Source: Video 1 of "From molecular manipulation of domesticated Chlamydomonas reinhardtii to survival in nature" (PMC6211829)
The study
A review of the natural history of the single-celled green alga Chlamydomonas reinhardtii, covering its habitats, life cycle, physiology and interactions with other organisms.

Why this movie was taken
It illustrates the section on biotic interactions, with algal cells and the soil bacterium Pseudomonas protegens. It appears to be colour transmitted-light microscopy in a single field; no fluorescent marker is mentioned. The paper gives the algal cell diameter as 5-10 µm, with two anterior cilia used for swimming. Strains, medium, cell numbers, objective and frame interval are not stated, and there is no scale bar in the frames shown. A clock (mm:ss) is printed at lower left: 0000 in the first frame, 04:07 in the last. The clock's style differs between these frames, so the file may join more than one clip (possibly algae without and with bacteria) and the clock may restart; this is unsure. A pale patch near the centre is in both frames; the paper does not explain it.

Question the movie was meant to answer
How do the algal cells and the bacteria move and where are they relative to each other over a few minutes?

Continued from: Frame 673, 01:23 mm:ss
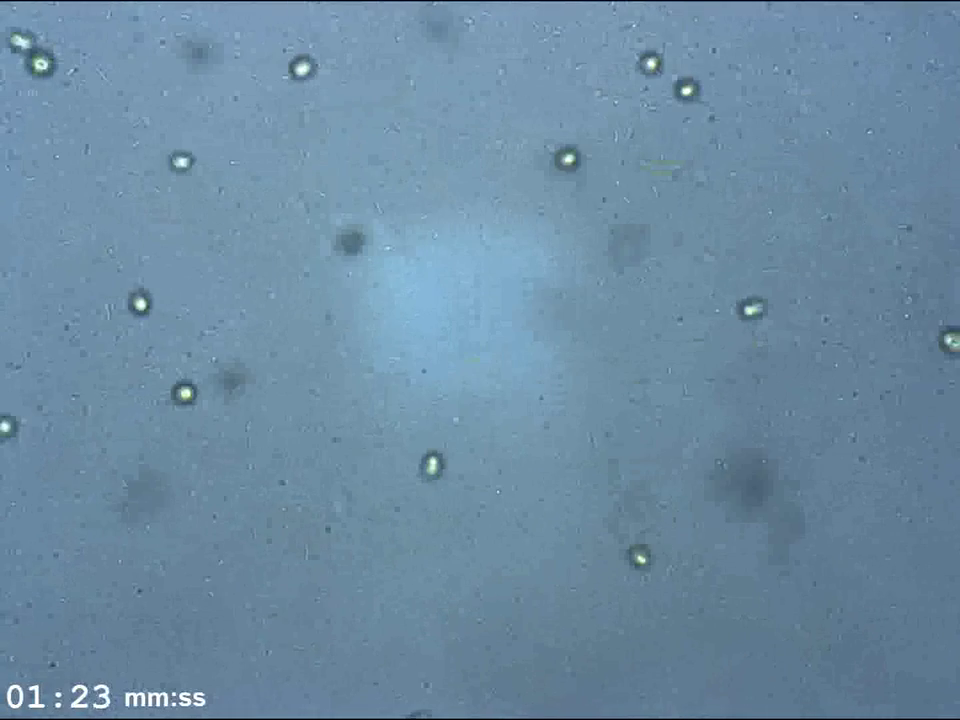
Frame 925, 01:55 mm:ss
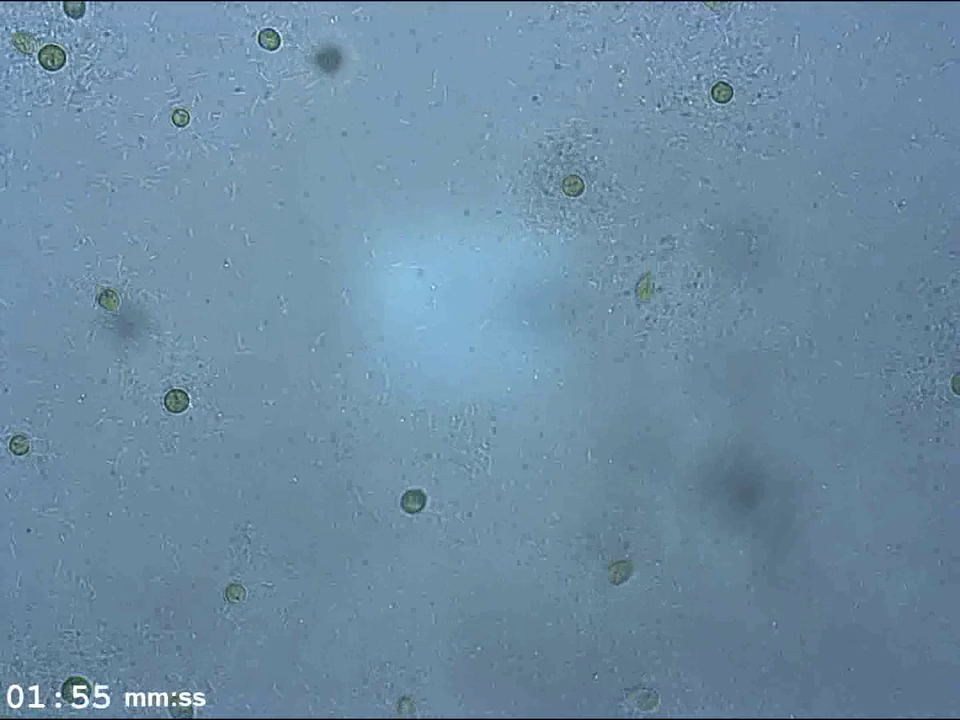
The bacteria are now gathering around the algae, the first clear sign of it in this movie. As focus returns to their plane at about 01:34, *Pseudomonas* rods already crowd around several algae, most densely at the upper left and around two algae beyond the central patch. Focus then changes little after 01:39, yet the lower of two nearly bare algae on the left gains about a quarter more rods around it within about 15 seconds, and the dense upper-left crowd thickens further; the other left alga gains only a small tight knot. That speed fits swimming rods accumulating, probably by chemotaxis toward algal products, rather than growth. The rods form clouds rather than tight coats; some clouds lie beside their alga, and other algae have few rods.

Most algae do not get away: about a dozen creep only a few micrometres, and a blurred one drifts at roughly 2-3 µm per second. This fits cilia loss, with bacteria close enough to deliver orfamide A, but neither is visible. Algae had largely stopped before any cloud was seen, the order also given in the original report, where bacteria began to surround algae that already appeared immobilised (PMC5701020). This is a different area from before 01:22, and defocus could have hidden earlier clouds, so the order is not certain.

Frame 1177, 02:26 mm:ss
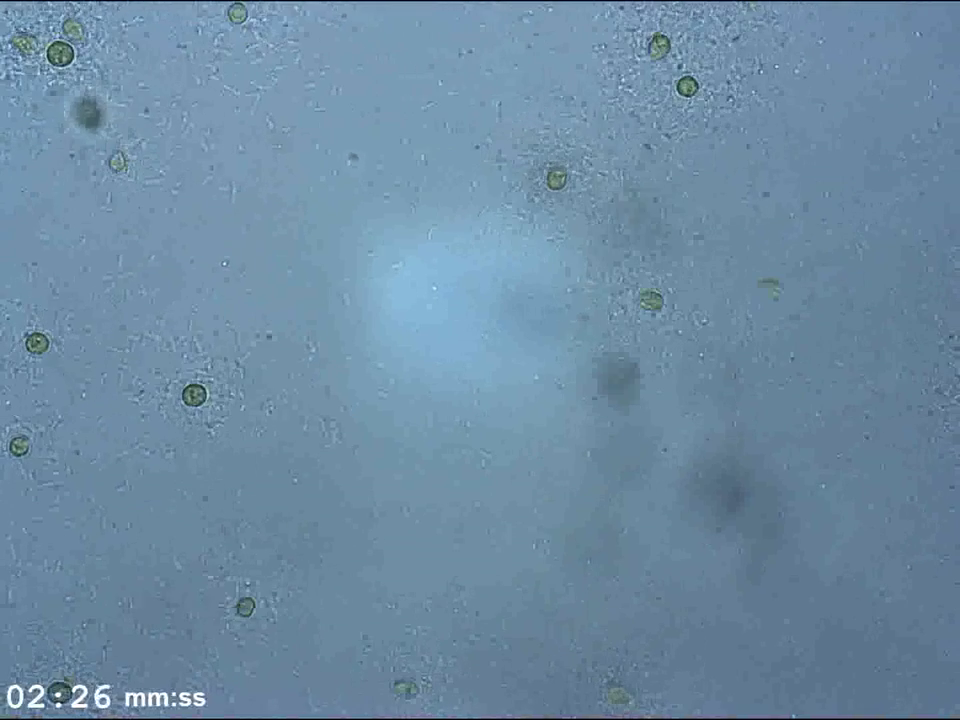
The *Pseudomonas* clouds persist around slow algae, but they hold them only loosely. The rods stay crowded around the upper-left group and the alga left of the central patch, which moves less than its own diameter. At upper right, other algae come to share the cloud of a resident cell, so a cloud can also grow or last by holding several sources of attractant. The alga beside the central patch wanders to the edge of its cloud and back, so the rods probably follow a diffusing chemical rather than grip the cell. The liquid far from algae now holds few rods for the same plane.

A small upper-left alga creeps about three to four diameters at roughly 1 µm per second and becomes ringed by rods on the way, supporting recruitment by swimming bacteria. Its pale, irregular outline is probably turning or defocus, not lysis.

Not every alga is immobile. Between about 02:02 and 02:07 several dark algae pass through focus, and at least one keeps a steady course across the field at about six to eight cell diameters per second, tens of micrometres per second, while the sharp algae beside it stay put. That is probably ciliary swimming by a minority that has not lost its cilia, or has only just arrived here; cilia are still unresolved.

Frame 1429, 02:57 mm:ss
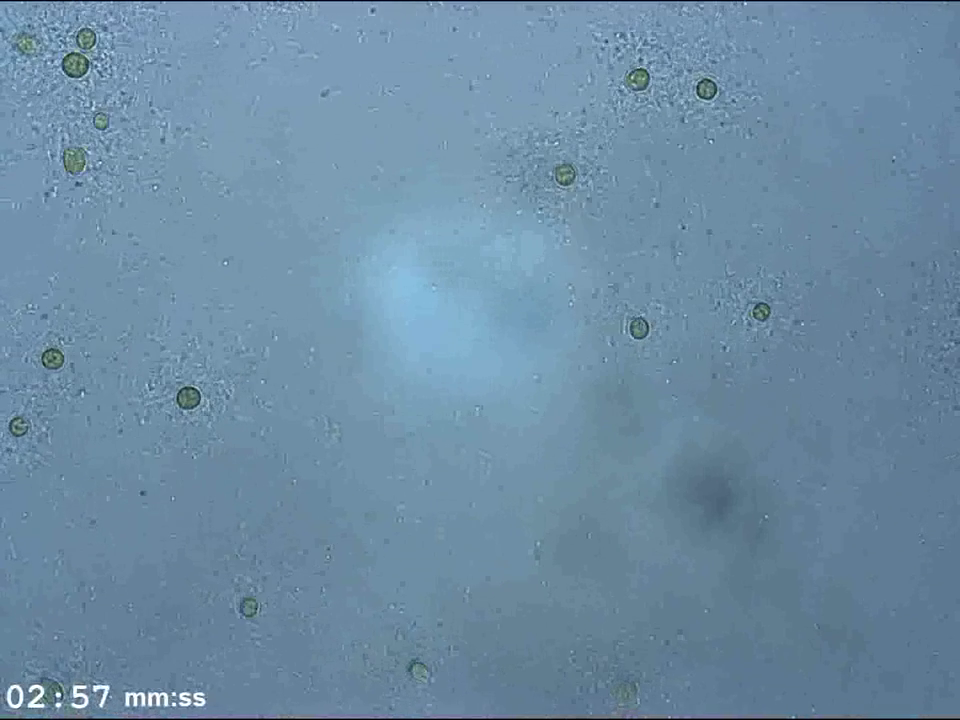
The *Pseudomonas* clouds now form around newly arrived algae as well as long-standing ones, which strengthens the case for recruitment of swimming rods. The far-right alga, only an edge at 02:26, comes into this plane by about 02:31 and is surrounded by a loose cluster by 02:57, with more than twice the rods it began with. The dark, blurred upper-left alga joins by 02:37, wanders back and forth, and ends among crowded rods. The bacteria are probably swimming up gradients of algal products, though both algae also arrived near existing crowds. Crowding overall is at its strongest about now.

The clouds turn over: rods thin around the alga right of the central patch, while its upper neighbour keeps a dense cloud. At upper right, two algae come close and then drift apart yet remain within one shared cloud, so the bacteria are not gluing them together.

Focused algae only creep or jitter, fitting lost or inactive cilia. But between 02:45 and 02:50 one alga, rising in and out of focus, crosses most of the field on a curved path at about eight diameters per second, 40-80 µm per second. Neighbours stay still and a second blurred cell takes its own route, so this is swimming, and its cilia are probably intact. The upper-left alga with the irregular outline now looks round and intact, arguing against lysis.

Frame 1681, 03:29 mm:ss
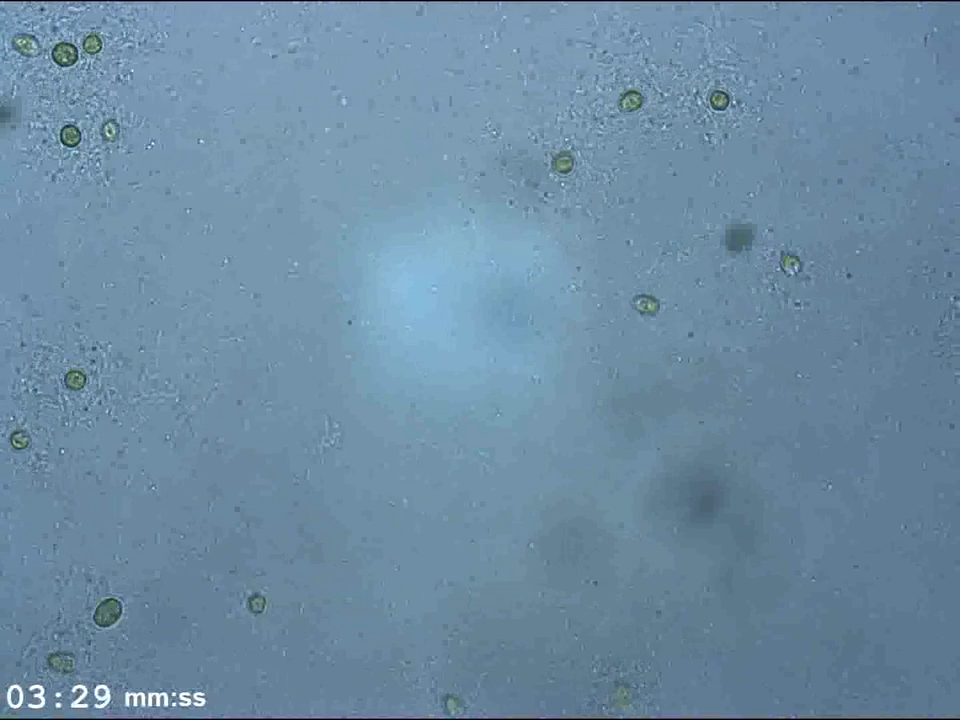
The *Pseudomonas* clouds are following the algae only loosely, and an alga can now be seen leaving its cloud. The large alga left of the central patch creeps away from its own rods until about 03:08, covers roughly two diameters in the next few seconds, and pauses beside its neighbour until 03:20. Within the next second it is gone from that plane, and two dark, haloed algae, one of similar size, appear a few diameters away and move off. It probably let go of the surface and swam, though which of the two it is cannot be settled. The rods at its former place fall to less than half by 03:29, while those around the remaining neighbour stay crowded. The other large alga entering focus lower on the left is a different cell, since it was already there before this one left.

From about 03:23 one of the moving algae crosses the whole field, rising into focus at the patch and sinking again, at about four diameters per second, 20-40 µm per second, while others nearby take different courses and the focused algae stay put. This is slow swimming and not a shared current, so immobilisation is incomplete or reversible in some cells. A third blurred alga only drifts out past the top at a few micrometres per second.

The far-right alga creeps two to three diameters and keeps a cloud that trails it, whereas rods thin around the one right of the patch. Bacteria probably track diffusing products that fade once the source moves; focus may contribute. The upper-left and upper-right groups keep their clouds; cilia remain unresolved.

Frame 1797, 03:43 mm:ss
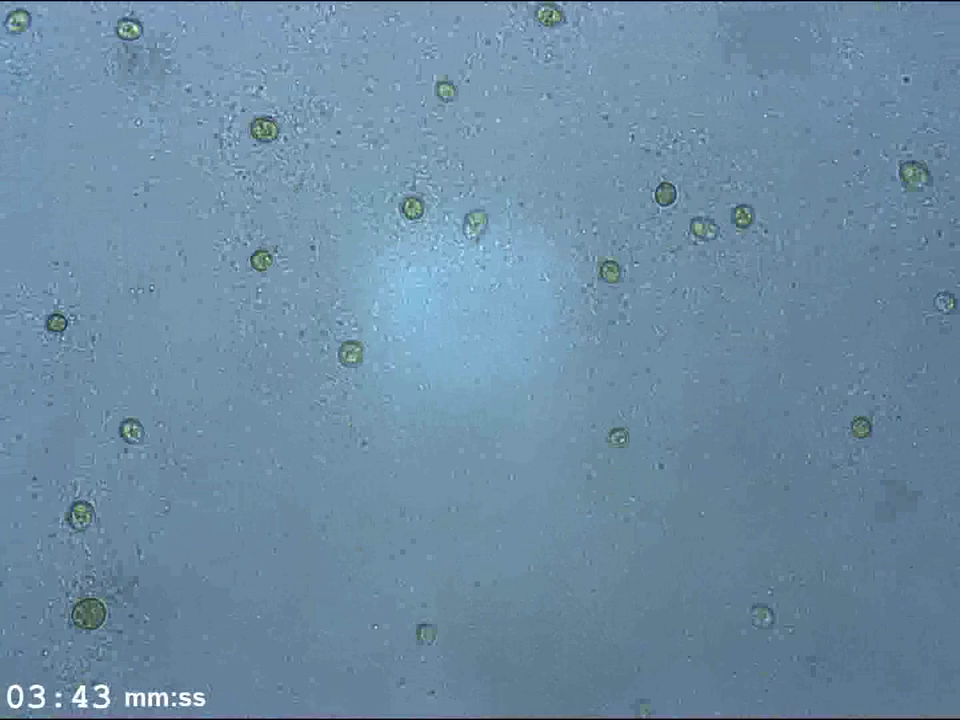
The algae stay largely immobile, and *Pseudomonas* clouds turn up around them in more than one part of the sample. Between 03:31 and 03:35 the whole field slides sideways: the upper-right trio keeps its spacing and travels with its neighbours and the dark smudge, so the sample moved and these cells did not swim. From 03:35 to 03:38 the newly exposed algae creep less than about a diameter and one turns, fitting cells without effective ciliary beating. Further jumps by 03:41 and 03:43 bring other areas, so the large cell now at lower left is not shown to be the earlier one there.

Rods crowd around the alga beside the patch at 03:35, and by 03:43 around the large lower-left cell and the upper-right group. Other sharp algae have few rods, so gathering is uneven, perhaps reflecting how long each has rested or what it releases. Small, pale bodies that moved with the glass could be dead cells, empty walls or debris; they do not show killing. Cilia remain unresolved.

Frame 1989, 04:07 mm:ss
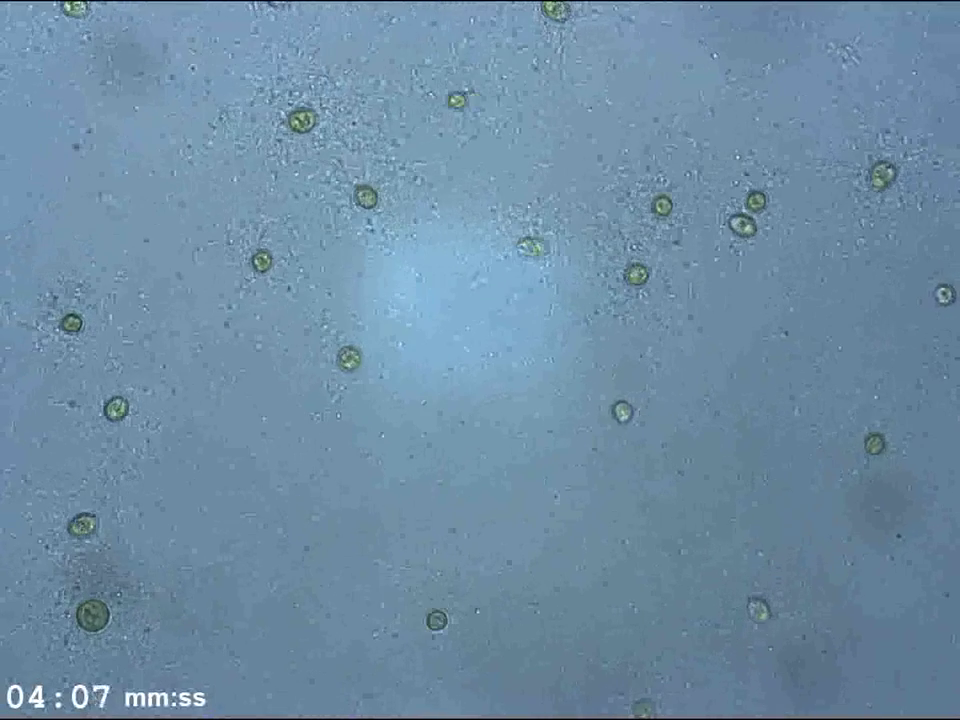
The algae stay effectively immobile while *Pseudomonas* clouds persist around them. Nearly all of the roughly two dozen remain recognisable for 24 seconds; most shift by about their own diameter or less and the most mobile about two, roughly 1 µm per second or less and in different directions. The pale oval alga by the patch wanders and changes outline, probably turning. That resembles passive drift or weak gliding, not breaststroke swimming.

Rod density around most algae now changes little: the dense upper-left cloud persists as its alga creeps, the far-left alga and the large lower-left cell keep about the crowd they had, and algae with few rods mostly stay nearly bare. The clearest gain, about a fifth, is at upper right, where two algae meet at about 03:55 and stay close, so two sources may feed one cloud. Rods thin somewhat around a couple of others, so bacteria are probably still redistributing, though focus may contribute.

One dark alga passes the central patch at about 03:52, covering about five diameters per second for at least two steps before leaving focus, so a rare cell probably still swims. The sequence supports gathering around immobile algae; orfamide A, calcium signalling and cilia loss remain inferred from other work.

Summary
Chlamydomonas swims by beating two anterior cilia. In other work, *Pseudomonas protegens* gathers around it and releases orfamide A, which raises algal calcium and causes cilia loss (PMC5701020). Until about 18 seconds, most of the forty or so algae swim freely, changing places at every image while a few stay put. At about 19 the view changes abruptly, when the original report says bacteria were added at the coverslip corner; inflowing liquid smears the algae. By 26, bacterial rods fill the liquid, evenly spread. Algae then stop progressively: about one in six holds its place between images at first, about half by 01:00-01:05, and about three quarters from 01:30. Bacterial crowding is not visible until about 01:34, in an area reached by a sample move at 01:22. Clouds of rods are densest around 02:30-02:55, and grow, thin and re-form as algae creep. A few algae still swim across the field (02:05, 02:45-02:50, 03:23-03:30). After sample moves at 03:31-03:43, other areas show the same pattern, nearly unchanged to 04:07. Cilia, calcium and orfamide A are never visible.

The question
The movie answers this largely. Algae first swim individually, without lasting groups (0000 to about 18). From about 01:00 most focused algae hold their places, and later they creep at about 1 µm per second or less (02:26, 03:43-04:07), while a minority still crosses at 20-80 µm per second. Bacteria are evenly spread among algae at 01:06-01:11, then crowd loosely around many, but not all, of them from about 01:34, while liquid far from algae holds few rods. Rods accumulating around nearly stationary algae, including newcomers (01:55, 02:57), suggest that bacteria approach algae. Individual bacterial paths cannot be followed. Changes of focus and area prevent a continuous history, and there is no control without bacteria over the same time, so the movie does not show that bacteria caused the immobility.

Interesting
First, many algae stop about forty seconds after the bacteria are added, before clouds are visible. This matches the 30-40 seconds in which orfamide A alone stops algae in other work, so a dissolved product may act without crowding; alternatively, algae may settle on glass. The order is moderately sure, because defocus and the change of area could hide clouds. Tracking the same algae with labelled cilia and a calcium reporter, with wild-type or orfamide-deficient bacteria, would test this.

Second, neighbouring algae differ greatly in their bacterial crowds, and a crowd falls to less than half once its alga leaves (03:08-03:29). Cells may release different amounts of attractant, or have rested for different times. The unevenness is fairly sure, its cause is not. Bacterial tracking around immobilised algae, with chemotaxis mutants and dead algae as controls, could separate these.

Third, a few algae swim on among immobile neighbours, and one leaves its cloud and probably swims off at 03:20. Some cells may have received too little product, kept their cilia while pausing, or arrived late from cleaner liquid. The swimming is sure, the reason a guess. Imaging cilia on resting and moving cells in the same field would decide. Resting algae also creep in separate directions; jostling by bacteria or gliding on remaining cilia could both do this.

